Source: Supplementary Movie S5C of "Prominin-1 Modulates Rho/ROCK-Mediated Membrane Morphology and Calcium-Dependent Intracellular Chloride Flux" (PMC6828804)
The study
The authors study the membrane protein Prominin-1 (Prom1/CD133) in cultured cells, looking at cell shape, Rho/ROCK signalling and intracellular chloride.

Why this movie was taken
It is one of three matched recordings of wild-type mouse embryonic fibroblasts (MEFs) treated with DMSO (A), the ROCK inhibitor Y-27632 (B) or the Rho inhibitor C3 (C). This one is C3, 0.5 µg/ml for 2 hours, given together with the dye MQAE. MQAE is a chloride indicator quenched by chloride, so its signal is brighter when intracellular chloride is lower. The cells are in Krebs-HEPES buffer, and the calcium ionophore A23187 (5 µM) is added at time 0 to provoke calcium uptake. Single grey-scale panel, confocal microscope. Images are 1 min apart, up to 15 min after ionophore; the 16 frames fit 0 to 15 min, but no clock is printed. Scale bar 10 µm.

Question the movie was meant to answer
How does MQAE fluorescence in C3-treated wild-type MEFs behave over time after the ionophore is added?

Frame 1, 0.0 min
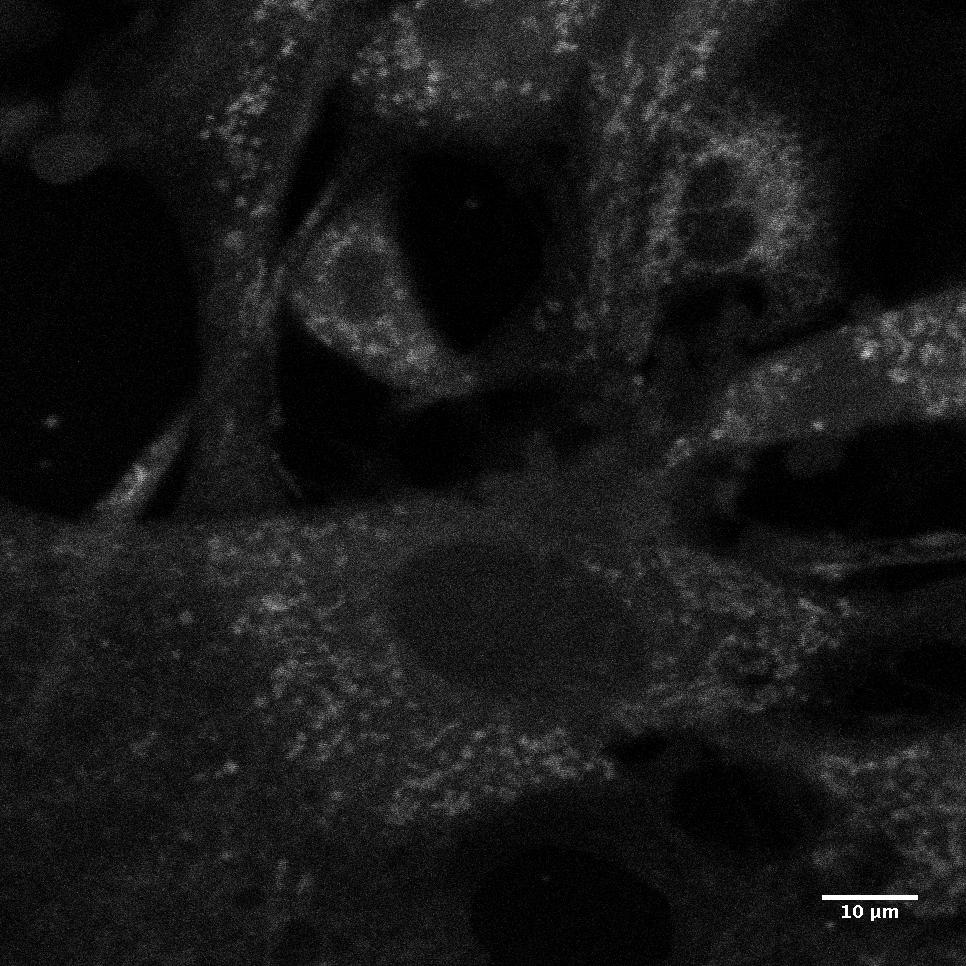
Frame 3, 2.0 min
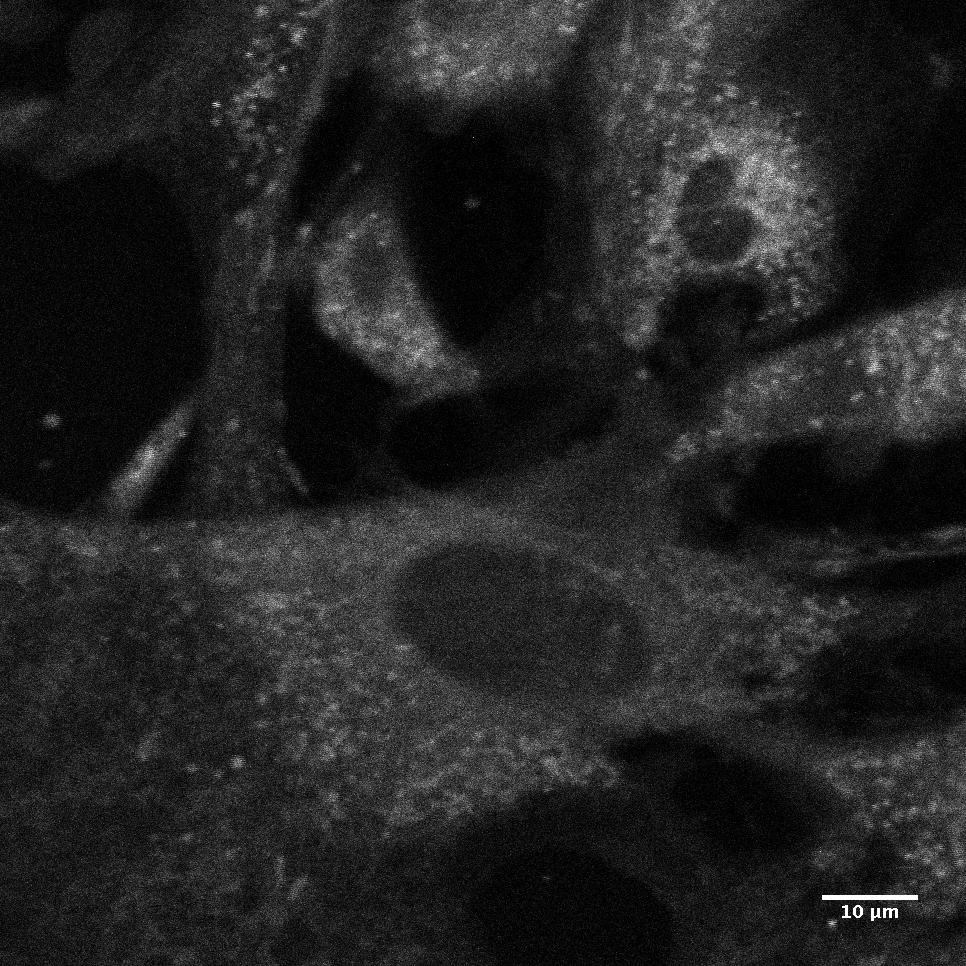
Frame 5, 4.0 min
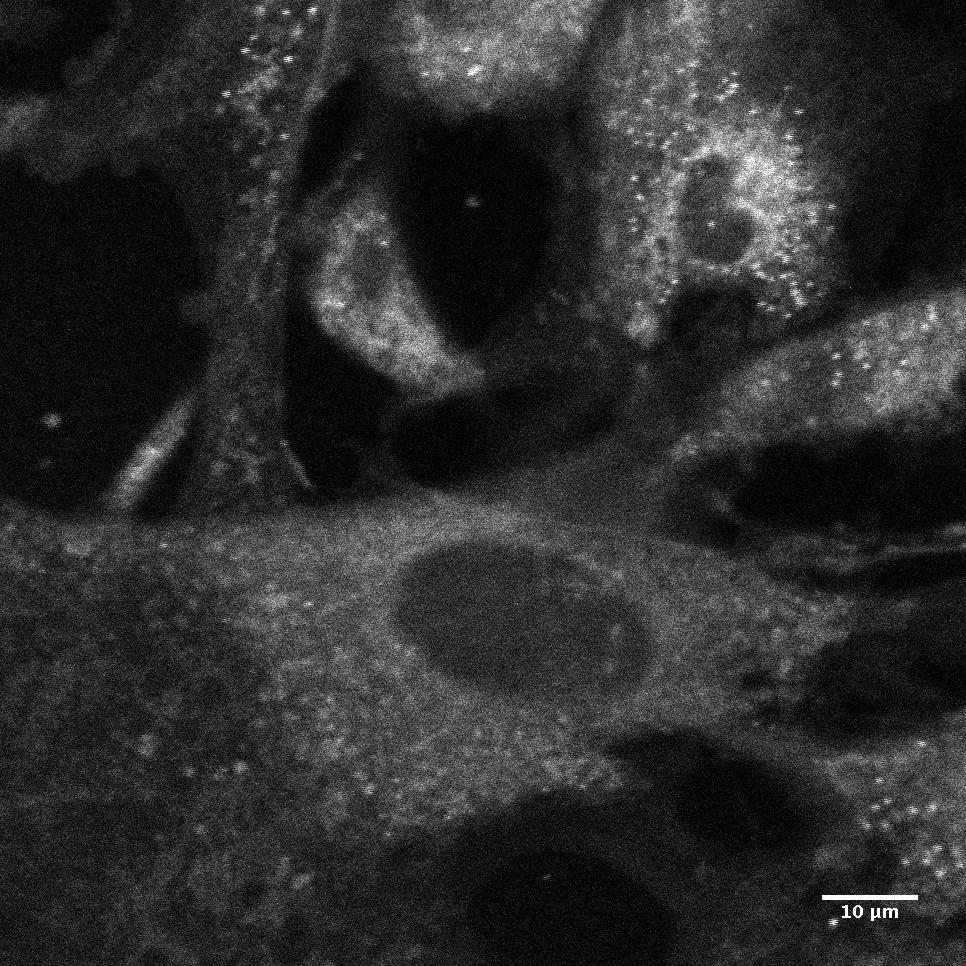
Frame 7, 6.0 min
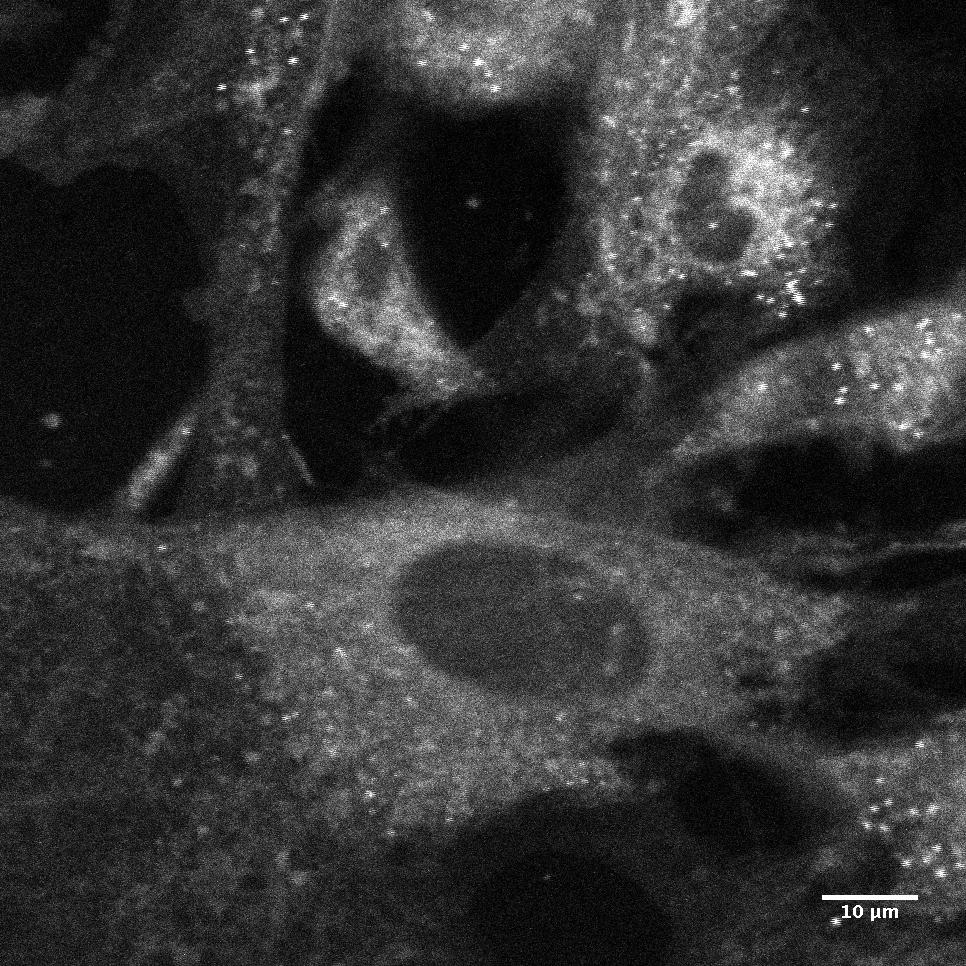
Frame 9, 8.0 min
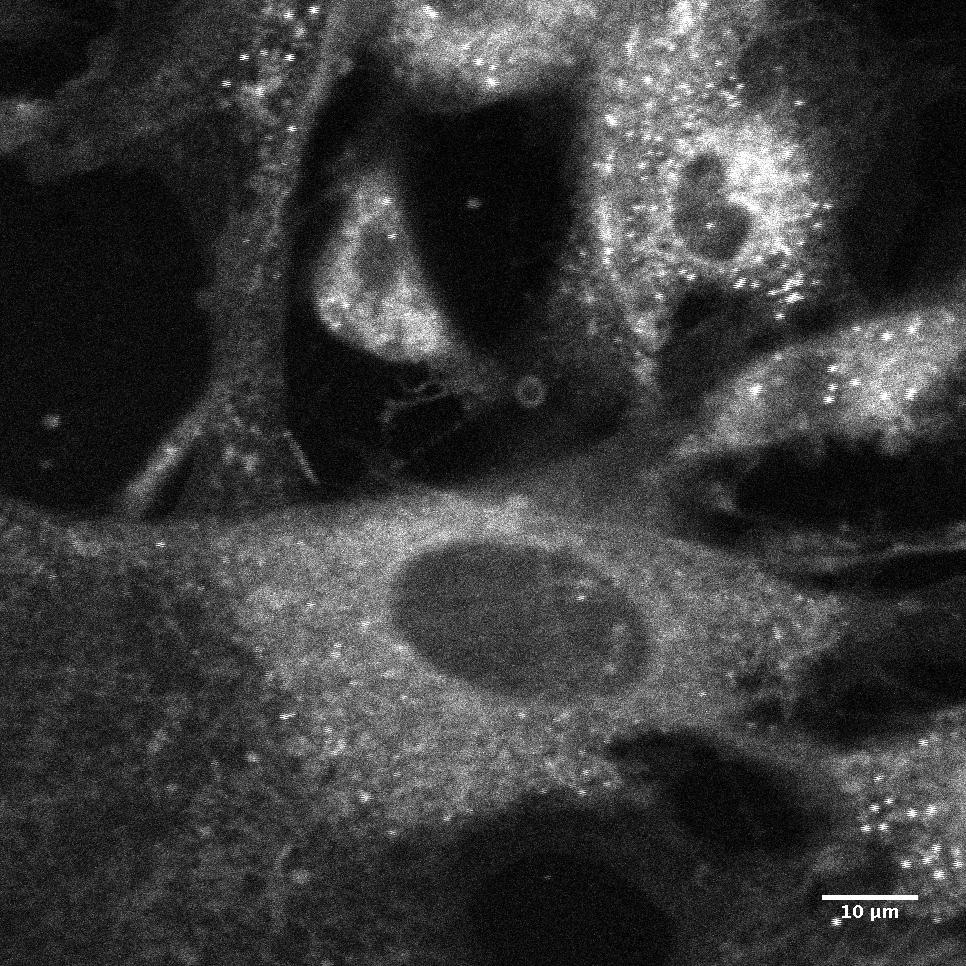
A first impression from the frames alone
Granular organelle signal fades before the cytosol brightens, as if dye leaves a compartment. Seen: distinct perinuclear grains at 0 min blur mainly in the first minute, when total signal rises only about a tenth; diffuse cytosol then brightens steeply from 1 to 2 min. Known: MQAE is a quinolinium cation before its ester is cleaved, and calcium overload can depolarise mitochondria. Inference: mitochondria may have held cationic dye and released it after calcium entry, raising cytosolic signal with no change in chloride. A focus shift in the first minute is the main alternative.

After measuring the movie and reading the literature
Early grain blurring is probably a focus jump
In the first minute after the calcium ionophore, bright grains lose contrast in 4 of 7 scored cells and gain it in 1, then brighten again with everything else; the signal lost is far too small to explain the later rise, so a shift of focal plane when the drug was added is more likely than dye leaving mitochondria, although focus could not be tested directly.

The finding proposes that MQAE sits in mitochondria and escapes when calcium enters, brightening the cytosol with no change in chloride. What cannot be tested comes first: one plane, no mitochondrial marker, no frames before ionophore. Focus, grain identity and release are therefore all inferred.

What is seen is a one-step loss of fine contrast between 0 and 1 min in 4 of 7 scored cells: flat 0.71, triangle 0.80, top 0.62, upper-right column 0.87. It is not significant in 2 of 7, including the left elongated cell the finding probably meant (0.86, CI 0.77-1.02), and a rounded cell goes the other way (1.51). In the flat cell the grains do not go on fading: from 1 to 2 min their contrast rises 1.38-fold with everything else, back to its starting value, although relative contrast stays lower.

The budget, measured in the flat cell, argues against release as the cause of the rise. Grains lose about 2 units while the diffuse floor, net of background, gains under 1; the floor later climbs about 64. Emptying every grain would supply about 13, and grain signal doubles by the end. Strong quenching inside the organelle is the remaining loophole. The first-minute rise in total signal is largely background: 6 of 6 cell-free regions brighten, and 5 of 7 cells do not rise at all once it is subtracted. Why the surroundings brighten is untested.

A change of focal plane at drug addition fits the opposite changes between cells, one widened particle outside the cells and nuclear structures coming into view. Of five other files opened, three show plane- or field-type changes at the same interval (S5B, S3A, and a green movie whose second frame is a different view); S3B dims as a whole and S5A is steady, with no grain loss. Against focus: 2 of 3 particles do not widen; the rounded cell also truly brightens (net 1.28), which could explain part of its gain; and a simulated grain loss fits the flat cell's pattern better than a simulated in-plane blur. I hold focus at about 60%.

Mitochondrial rounding is a fair rival: threads look rounder by 2-4 min, by eye, and calcimycin-induced swelling with dye loss is known in fibroblasts (PMC4879635). The source paper plots whole-cell intensity, mentions no grains, and its stills skip the 1 min frame. Its plate-reader rise shows that MQAE brightening itself is not a focus effect. Verdict: contrast loss partly confirmed; dye release not supported as the cause of the rise.

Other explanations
1) Dye release from mitochondria: about 12% for some real part; under 3% as the cause of the rise. For: grain contrast falls in 4 of 7 cells at ionophore addition; the synthetic grain-loss pattern fits the flat cell. Against: measured in 1 cell, the loss is 2.1 units against a later diffuse rise of about 64 (3%); emptying all grains (12.6) would give about 20%, and grain excess doubles by frame 16; floor net of background moves +0.8 during the loss; S5A shows none. Loophole: strongly quenched organelle dye. Untested: mitochondrial marker, FCCP, clamped chloride.
2) Mitochondrial rounding or swelling: about 18%. For: threads look rounder by frames 3-5 (by eye, not counted); ring-like granules in S5A by frame 9; published calcimycin-induced swelling in fibroblasts. Against: does not explain the round cell or the widened particle.
3) Grains unchanged, only swamped by diffuse signal: rejected for frame 1 to 2, since absolute grain SD falls 25-30% in 3 of 3 flat-cell regions.
4) Extra light from outside cells (ionophore fluorescence, bath dye, stray light): rise seen in 6 of 6 cell-free regions and 3 of 3 particles; cause untested. A23187's own fluorescence is recalled and was not confirmed by search. Explains the mean rise, not the grain loss.

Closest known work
Nearest, passages opened: PMC4879635. Calcimycin (4Br-A23187, 2 uM) causes mitochondrial thread-to-ball change and loss of trapped calcein in human fibroblasts. Same: ionophore, fibroblasts, organelle dye loss. Differs: dedicated mitochondrial markers, Mg-free medium, no MQAE. What would be left as new is only that MQAE does this, which is not shown here.
PMC5487341 (passages opened): A23187 gives an immediate fall of mitochondrial calcein in cardiomyocytes, explained by A23187 interacting with cobalt. Same: early, misleading organelle-dye loss. Differs: dye, cell, mechanism.
PMC12706018 (passages opened): review of mitochondrial potential dyes and quenching; no MQAE in the passages read.
PMC8481871 (passages opened): MQAE lifetime imaging in glia; nothing on organelle MQAE in the passages read.
No paper on MQAE release from mitochondria found (titles and abstracts of open papers only).

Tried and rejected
Frame-1 grain masks show a dramatic fall (66.7 to 56.0) but are biased: a frame-3 mask gives none (52.1 to 53.7). Scale-spectrum test of blur v grain loss: leaned to grain loss but does not decide for a confocal section. Edge profiles: noisy or confounded by cell movement. Gain change rejected; drift rejected. Region-wide 20th-percentile floor contaminated by dark areas, replaced by a local floor. A folder other11, which I did not open this session and whose source I cannot verify, was also processed; the picture there titled 'S4F' is that folder, not MOESM11. It seems to show grains blurring in frames 2-3 and sharpening at frame 4, but it is not counted.

